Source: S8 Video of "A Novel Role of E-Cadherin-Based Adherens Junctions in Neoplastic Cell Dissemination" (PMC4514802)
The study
The authors use cultured rat liver epithelial (IAR) lines, the normal-like IAR-2 and several transformed descendants, to test what the cell-cell adhesion protein E-cadherin does in the movement of transformed cells, both on plain substrates and on a layer of normal cells.

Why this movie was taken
It shows the parental transformed line, IAR-6-1 (transformed in vitro with dimethylnitrosamine; expresses E-cadherin but not N-cadherin), alone on a two-dimensional substrate with no normal cells beneath. It is the comparison for a companion movie of IAR-6-1 cells expressing a dominant-negative E-cadherin (W156A). Single panel, grey transmitted-light images that look like DIC; no fluorescent marker is shown, so E-cadherin itself is not visible. The printed clock runs from 0' to 500' (minutes) over 101 frames, about 5 min per frame. There is no scale bar in the frames; the microscope and objective for this movie are not stated.

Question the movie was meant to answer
How do these cells move on a flat substrate, and what happens when they meet neighbouring cells?

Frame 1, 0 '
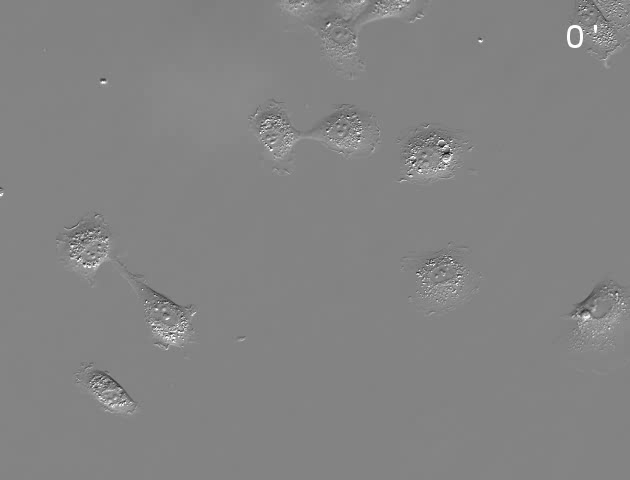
These transformed liver epithelial cells have been plated so sparsely that each can crawl as an individual, yet they still make E-cadherin, the adhesion protein that would normally hold them in a sheet. In crawling cells generally, Arp2/3-driven actin polymerisation pushes out a thin lamella, integrins anchor it to the substrate, and myosin II pulls the body and tail forward. When epithelial cells touch, E-cadherin can engage its partner on the neighbour, connect through catenins to actin, and help quiet protrusion at the contact. The movie tests whether IAR-6-1 cells stop, stick or separate after meeting.

At the start, most cells are well spread and active at their margins: flat lamellae with small ruffled edges surround a granule-rich centre and a nucleus with clear nucleoli. Several solitary cells have protrusions on more than one side, so their direction is not yet obvious. Two pairs are linked by narrow bridges, one short and tapered, the other long and thin, and a looser group sits at the upper edge. The bridges suggest cells under tension while pulling apart, but a single frame cannot separate a stretched cadherin contact from a retraction tail or a link left by division. One solitary cell carries large vacuoles, of unknown cause.

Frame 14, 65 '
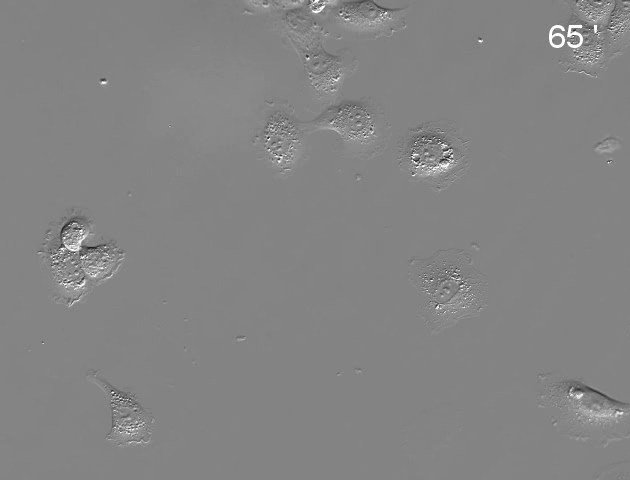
One cell of the long-bridged pair enters mitosis, and its tether decides where it divides. It narrows to a spindle by 10', and at 15' it is already a smooth sphere against its neighbour, more than two rounded-cell diameters away from where it lay. As its substrate adhesions disassembled, tension in the bridge probably snapped it in. Two daughters are present by 40', and by 65' one is respreading with a ruffled edge while the other remains rounder. The bridge therefore bore load. Its entry into a new mitosis makes a leftover from a previous division unlikely; an E-cadherin contact is plausible but unlabelled.

The other pair shows a less durable contact: its bridge thins, the cells are apart at 45', and by 65' a process links them again. Contact here neither locks the cells together nor drives them permanently apart.

The solitary lower cell has polarised, advancing behind a broad lamella with a drawn-out tail, as expected when myosin retracts the rear against lingering adhesion. The vacuolated cell protrudes around its edge but barely travels, so protrusion without polarity yields little migration.

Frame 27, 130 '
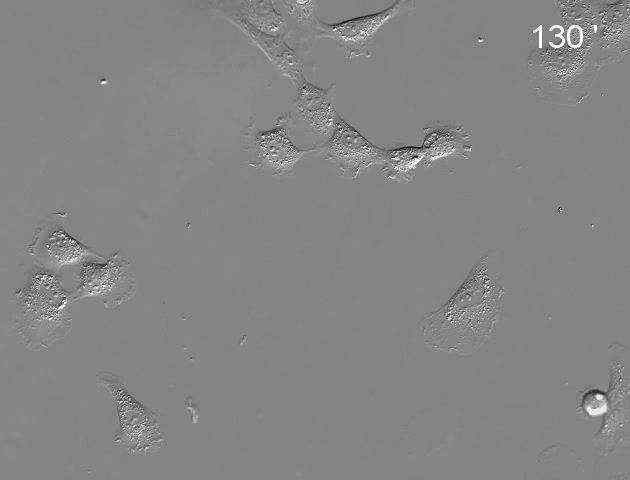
Contacts now organise these cells into tethered groups whose members keep crawling. In the earlier dividing group, both daughters respread and a gap opens between them and their neighbour. All three push lamellae outward while narrow bridges persist across the inner side. Protrusion is probably suppressed at contacts and free elsewhere, with retained adhesion resisting separation; E-cadherin is the candidate, though the new daughters may also share a midbody link.

The second pair joins a cell from the upper group, and taut, concave edges suggest actomyosin tension along the resulting chain.

The vacuolated cell retracts by 85', is spherical by 90', and is cleaving at 115'; by 130' its daughters are spreading and one has met the chain. Its earlier immobility may therefore have partly reflected approaching mitosis.

The central solitary cell polarises by withdrawing one side by 120' but travels little, as does the tailed cell. At lower right, a cell rounds by 80' and looks two-lobed, out of focus, at 100'-105'. By 115' a flat cell and a bright sphere occupy the place of that one sphere, with no other cell seen arriving, so it has very probably divided, one daughter spreading well before the other.

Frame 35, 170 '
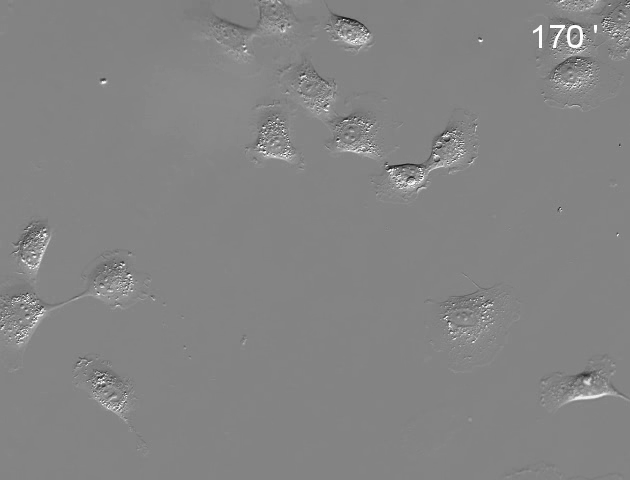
Tension breaks the cell chain, and several of its contacts prove reversible. By 135' the middle cell has separated from the newborn pair and drawn up beside the upper cell, while the bridge to its left neighbour is gone. That neighbour touches the upper cell, then leaves by 150'; the middle cell separates from the upper cell and rejoins it. Actomyosin pull probably exceeds the strength of these contacts, although E-cadherin remains unseen. The vacuolated cell's daughters stay joined, perhaps by a midbody.

In the left group, the upper cell's link to the right-hand cell is drawn into a fine strand that lasts until 155' and is gone by 160'. The right-hand cell's other bridge, to the lower-left cell, stretches into a long, thin tether as it crawls away, so some links outlast others.

The solitary lower cell withdraws its tail by 150' and reverses polarity by 165', without touching another cell; reversal therefore need not be contact-induced. The central solitary cell broadens again but barely travels. At lower right, the daughter that had stayed round spreads by 135' beside its flat sister.

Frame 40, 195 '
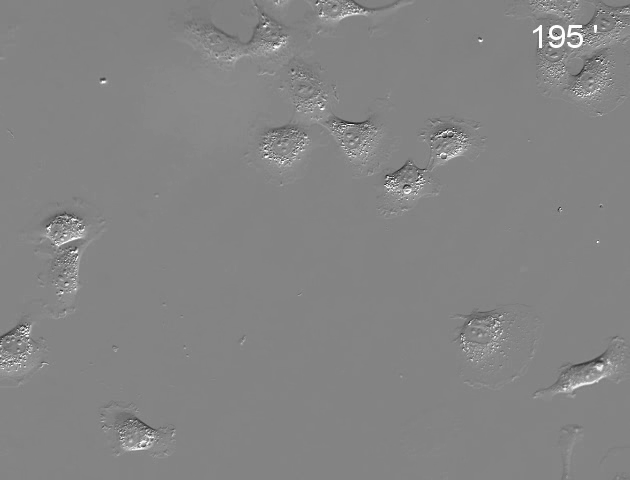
The broken tether shows that separation does not commit these cells to moving apart. The left group's long bridge is gone by 175', probably because traction exceeded its adhesion, and the right-hand cell turns back. The upper cell, until now still joined to the lower-left one, leaves it by 185' and meets the returning cell. By 190' the two lie flank to flank, and by 195' a sharp border divides them while lamellae spread at their free ends. That fits local suppression of protrusion and a new E-cadherin junction, although the protein is unseen.

The solitary lower cell switches front again: its thin lower process has broadened into a lamella by 175', the opposite end retracts by 185', and by 195' it protrudes on two sides. With no neighbour touching it, this instability looks intrinsic. The central cell finally polarises, its broad lamella carrying it a short way.

In the upper cluster, concave margins persist between attached cells, and the vacuolated cell's daughters remain linked by a narrow bridge.

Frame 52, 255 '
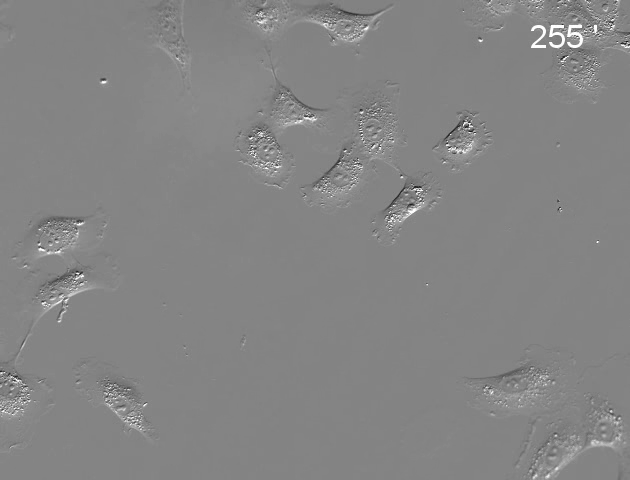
The cells are exchanging neighbours: contacts form, carry tension and fail within tens of minutes, so adhesion links them without fixing their partners. The upper cell wedges down between its two neighbours as their bridge tightens by 215'. It lies flank to flank with the right-hand cell by 235', then slides below it, still attached, and has broken from the left cell by 255'. A cell from the upper cluster is tied to that upper cell by a lengthening tether from about 210' until 230'. It loses this link, sheds its own neighbour by 245', and crawls into the vacated gap, trailing a long, thin tail. Concave edges between attached cells probably mark actomyosin pulling on E-cadherin contacts that remodel easily.

The vacuolated cell's daughters part between 235' and 240', through midbody abscission or adhesive failure; one is now tethered to the right-hand cell, the other alone.

On the left, the lower partner touches the third cell by 205', then returns toward the first, drawing that new contact into a tether. The solitary lower cell reverses twice more without touching a neighbour, supporting intrinsically unstable polarity.

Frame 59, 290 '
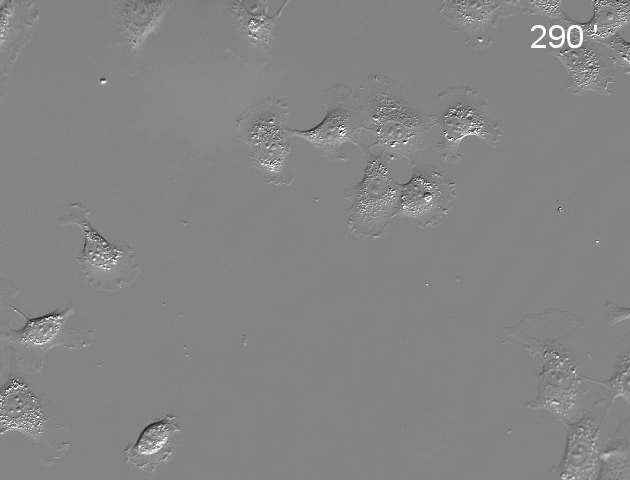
Tethered cells are gathering into a loose cluster here, held by local contacts that leave their free edges motile. The cell that crawled into the central gap keeps its long tail anchored until 280', reaching forward toward the right-hand cells; by 285' the tail has let go and the body has drawn up beside them, probably through stored actomyosin tension. By 290' a narrow bridge also ties it to the left cell. The vacuolated cell's separated daughter respreads and touches the group, while its sister has joined the lower cell along a broader contact. Arched gaps between attached cells suggest tension, and outer lamellae keep ruffling.

The left pair does the opposite: their contact is drawn into strands by 270' and is broken by 275', after which both extend new lamellae. E-cadherin is probably engaged in both settings, but it cannot be seen here.

The solitary lower cell reverses again untouched, spreading its former rear by 270' and pulling in its old front as a tail. By 290' it is compact; contraction or early rounding could explain this.

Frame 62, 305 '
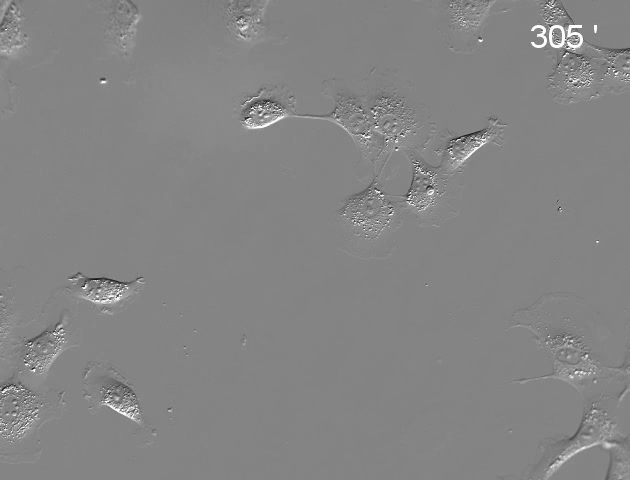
The cluster stays connected while its contacts are pulled thin, because its outer cells keep crawling or contracting against it. The left cell withdraws its lower margin and compacts by 305', lengthening its bridge into a thin tether, while the cell at the tether's other end presses flank to flank with its right neighbour. The lower cell advances behind an outward-facing lamella, drawing its contacts into strands. These links probably combine E-cadherin adhesion with actomyosin tension. The vacuolated cell's detached daughter leaves the group's upper edge by 295', then elongates and meets its sister by 305'. Because they had fully separated, this is new contact, not a leftover midbody.

The solitary lower cell was contracting at 290', not entering mitosis: it extends a new lamella by 295', compacts again, then polarises toward the left group with a drawn-out rear by 305'. On the left, the upper cell loses its tail by 300' and stretches crosswise, approaching its former partner without a clearly resolved junction.

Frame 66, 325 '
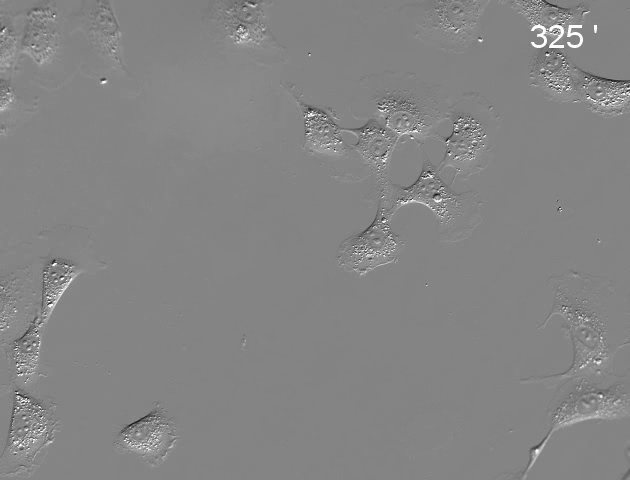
The left pair rebuilds its junction, then tensions it. The upper cell swings upright and meets its former partner by 315'-320'. By 325' it has a broad lamella on the side away from the contact, and a taut edge runs along both cells, consistent with protrusion shifting to free margins while actomyosin pulls on probable E-cadherin adhesion.

The solitary lower cell gives a different encounter: its front reaches the middle left cell's margin by 315', apparently touching it, then withdraws by 320' as the cell retreats. This resembles contact inhibition of locomotion, but its earlier untouched reversals mean contact need not be the cause.

In the cluster, the left cell's long tether shortens and its body draws close to its neighbour, trailing a tail on the outer side, so links can pull cells together as well as part them. The vacuolated cell's detached daughter respreads outward while strands still tie it to its neighbours, and the lower cell loses its outer lamella but remains connected.

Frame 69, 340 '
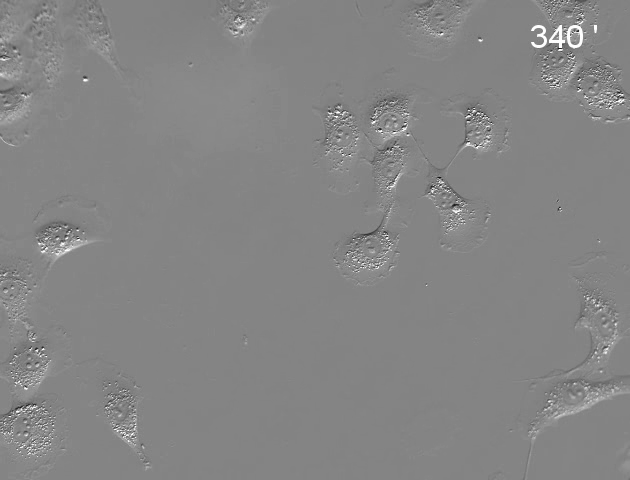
Tension outpaces adhesion again. The left pair's rebuilt junction fails within about 5 min: by 330' the upper cell has recoiled to a compact body trailing thin strands, and its former partner keeps a crumpled process at the torn end, as expected when a loaded contact gives way. The upper cell then becomes fan-shaped behind a broad lamella, with a taut, probably actomyosin-rich rear, while the partner respreads and abuts the cell below. A strand still runs back from the upper cell toward the left-edge neighbour.

The cluster is splitting too. Its right-hand cell pulls off the upper cell by 330', and the vacuole-bearing cell's bridge to the lower cell thins and is gone by 340'. Long strands still join these cells, probably through residual E-cadherin adhesion. The left cell's outer tail releases by 340', letting it spread beside its neighbours.

The solitary lower cell repolarises toward the left group again, its former front narrowing into a tail. By 340' its lamella appears to meet the partner's, so its earlier withdrawal was not lasting avoidance; whether a junction forms is unresolved.

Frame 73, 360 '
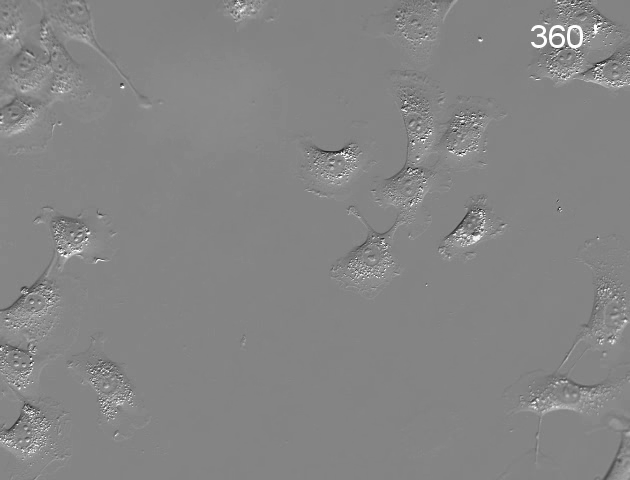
Cells keep trading partners: as one adhesion gives way, another forms nearby. The vacuole-bearing cell loses its strand to the upper cell by 345', while its tether to the right-hand cell thins and is gone by 355'. It then compacts with a taut edge and puts out small protrusions, isolated again. Meanwhile the right-hand cell reaches toward the upper cell, bridges the gap by 350', and lies close beside it by 355', while the upper cell elongates and extends a lamella at its free end. New E-cadherin adhesion would fit, though the protein is unseen.

The left cell leaves the cluster, drawing out a tail by 355' and retracting it by 360' into a concave, probably actomyosin-rich rear behind an advancing lamella. Among the left-hand cells, the upper cell's residual strand has become a thicker bridge to the left-edge neighbour, whereas the partner's contact with the cell below narrows, so links strengthen and weaken side by side.

The solitary lower cell still appears to touch the partner's lamella at 345'. By 350' it has pulled back and taken in its tail, and by 360' it protrudes at both ends. This second withdrawal after contact resembles contact inhibition, but because the cell also reverses untouched, the contact need not be its cause.

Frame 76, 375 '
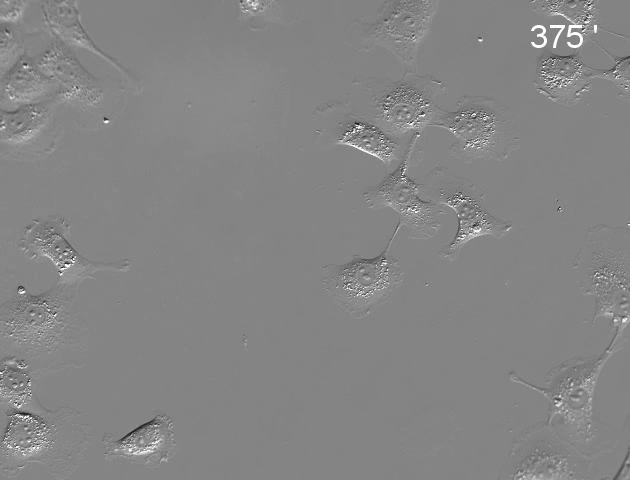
The cluster is stretching and re-forming at once, since contacts keep holding while cells crawl apart. The upper cell moves away from the middle cell, drawing their broad junction into a thin tether by 370', and the link from the middle to the lower cell thins likewise. On its other side, a cell coming down from above has reached the upper cell's free lamella by 375'. The left cell reverses: by 370' it has compacted with a taut outer edge, probably actomyosin-rich, and by 375' it lies against the upper cell. Its departure was therefore temporary. The isolated vacuole-bearing cell spreads back toward the middle cell, though a junction is not resolved.

Among the left-hand cells, the upper cell's bridge to its neighbour widens into a broad, arched contact as its free lamella collapses into a narrow process. E-cadherin reinforcement is possible, but overlapping lamellae could look the same.

The solitary lower cell polarises away from the left group, releases its tail by 370' and keeps going, its most sustained recent run. At lower right, the strands joining two cells are lost by 365', yet a new process relinks them by 375'.

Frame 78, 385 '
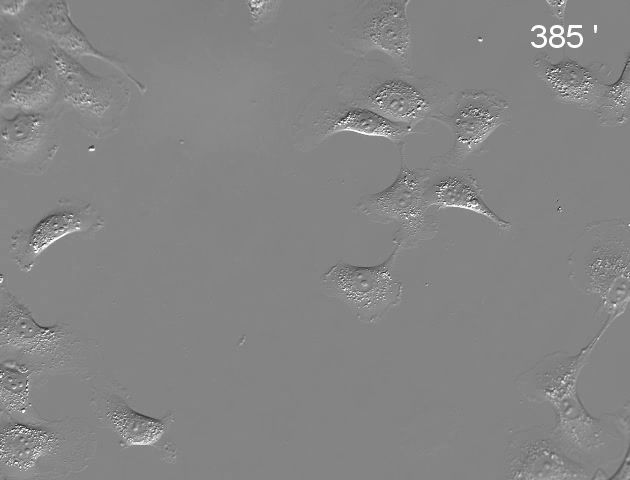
The cluster is consolidating around a shared gap while a broad contact in the left group fails, so a contact's width does not predict how long it lasts. The vacuole-bearing cell draws in its lower process and rejoins the middle cell by 380', leaving a tail on its outer side. The left cell now connects to the middle cell along a smooth concave edge, and by 385' the upper, right-hand, vacuole-bearing and middle cells nearly enclose a rounded gap. Such arcs suggest actomyosin tension between adhesive anchor points, probably involving E-cadherin. The lower cell's bridge shortens and broadens.

In the left group, the upper cell retracts its free process; its arched contact narrows by 380' and is gone by 385'. It becomes crescent-shaped, its taut rear facing the retreating neighbour and its lamella facing away. Such rapid failure weakens the earlier suggestion of junction reinforcement.

The solitary lower cell's run ends: it compacts, then extends a lamella back toward the left group, another reversal without visible contact.

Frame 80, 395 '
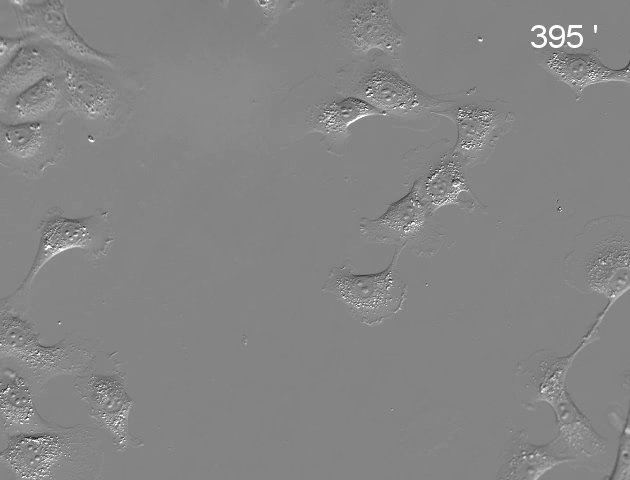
The cluster's ring gives way and rebuilds as an open chain, so its consolidation was brief. The left cell's link to the middle cell thins to a fine strand by 390' and is gone by 395', when the left cell has compacted. Meanwhile, the vacuole-bearing cell has withdrawn its outer tail by 390' and moved up against the right-hand cell by 395', keeping its contact with the middle cell, which stretches after it. Loss of rear adhesion probably let actomyosin tension and forward traction move it.

The left group's upper cell turns its former rear side back toward the neighbours below, and by 395' a long, taut process appears to reach their margin. Separation again leads to renewed contact, while the opposite end keeps a ruffled lamella.

The solitary lower cell now makes its clearest encounter. Its front reaches the left group's lamella by 390', and by 395' its body has drawn up close rather than recoiling. E-cadherin adhesion is plausible, but overlap without a junction remains possible.

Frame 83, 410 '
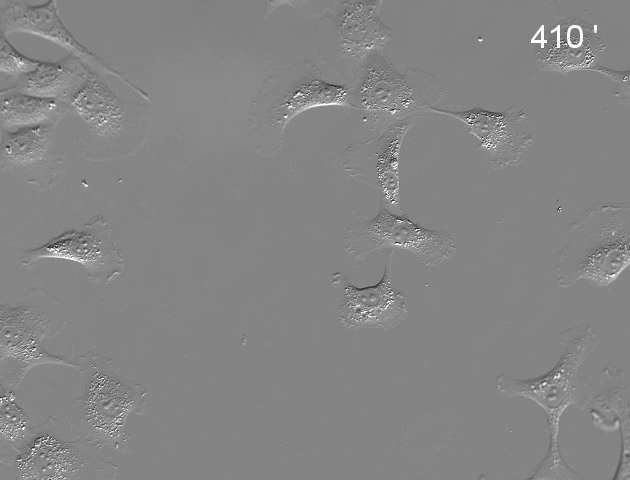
The open chain straightens under tension and swaps a link. The right-hand and vacuole-bearing cells hold only a thin strand at 400' and have parted by 405'. The vacuole-bearing cell then swings toward the upper cell, and by 410' it lies stretched between the upper and middle cells, with a straight, probably actomyosin-tensed edge on one side and a lamella on the other. The left and right-hand cells pull outward from the upper cell behind broad lamellae, drawing their contacts thin, while the middle cell spreads lamellae on both sides, across the line of pull. Protrusion thus continues at free margins while probable E-cadherin links bear load.

The long tether at lower right breaks between 405' and 410', and both ends retract. The left group's upper cell likewise loses its process by 405' and turns outward.

The solitary lower cell stays beside the left group as its neighbour's lamella narrows to a process reaching its margin. This persistence favours adhesion over simple overlap, although a junction is still unresolved.

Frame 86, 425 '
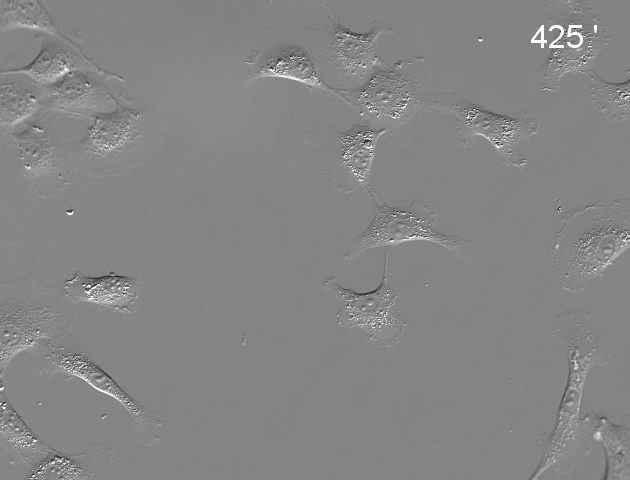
The cells redirect their crawling while thin attachments continue to hold several of them together. The solitary lower cell narrows on its free side at 415', then becomes a spindle with a lamella pointing away from the left group. Its rear still meets the neighbour's margin at 425', which strengthens the case for adhesion, though a junction is not resolved. A front opposite the contact fits local suppression of protrusion there. The left group's upper cell swings its lamella toward that same neighbour by 415', advances behind it, and retracts its tail by 425', ending close by.

In the cluster, the vacuole-bearing cell shortens toward the upper cell and spreads sideways, reducing its link to the middle cell to fine strands. The left cell loses its outer lamella and tail by 425' but stays tethered. Actomyosin contraction probably stretches these contacts, with E-cadherin a plausible load-bearing link.

At lower right, one cell withdraws a side process by 420' and becomes a spindle with a single broad lamella, showing that protrusions compete before polarity settles.

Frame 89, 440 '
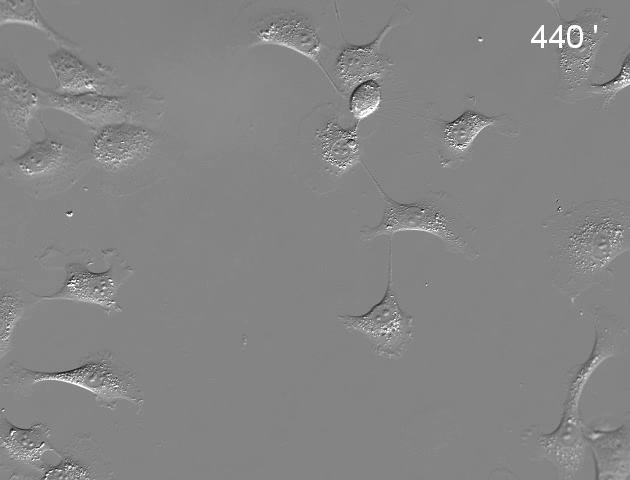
The cluster's upper cell probably enters mitosis while its neighbours are still attached. It draws in its margins and loses much of its flat lamella by 435', then becomes a smooth sphere by 440', leaving fine retraction fibres toward the right-hand cell. In dividing cells generally, focal-adhesion loss [PMC9106588] and cortical myosin drive such rounding; chromosomes are not resolved here, so division awaits daughters. Its broad bridge to the right-hand cell has thinned to these fibres, whereas a short link to the vacuole-bearing cell and the left cell's tether remain, and the cell above stays pressed against it. Further down, the links to the middle and lower cells become longer, thinner tethers but hold, consistent with adhesion under load.

The solitary lower cell draws its body away from the left group by 440', behind an outward lamella. A long tail still reaches back toward the group, so the contact is being stretched rather than clearly lost. The group's upper cell likewise protrudes away from its neighbour while a drawn-out process reaches back toward it.

The lower-right spindle reverses: its former front narrows into a process as the opposite end spreads beside a neighbour.

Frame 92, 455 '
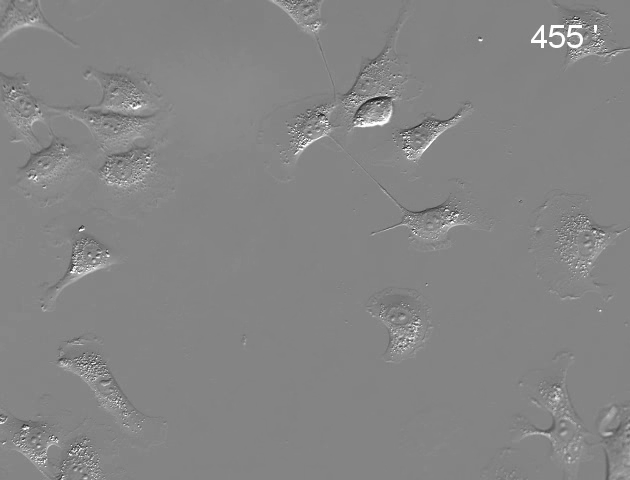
The mitotic-looking cell stays rounded while its tethered neighbours rearrange around it. It changes from nearly spherical to lemon-shaped by 450', which could be anaphase elongation or pull from its neighbours; no furrow or daughters are visible, so division is still unproven. The right-hand cell reverses, drawing out a tail on its far side by 445' and advancing a lamella toward the rounded cell.

The lower cell's long tether to the middle cell breaks at the middle cell's end by 450', leaving a straight strand that is retracted by 455'. The freed cell becomes a crescent with a broad lamella, while the middle cell has begun spreading on that side by 450', consistent with release of local tension or restraint. The tether to the vacuole-bearing cell lengthens yet holds, as does the left cell's, so load-bearing links, plausibly E-cadherin adhesions, fail one by one.

The solitary lower cell's tail still stretches toward the left-hand group at 450' and is retracted by 455', leaving a spindle with an outward lamella. The left group's process withdraws in parallel.

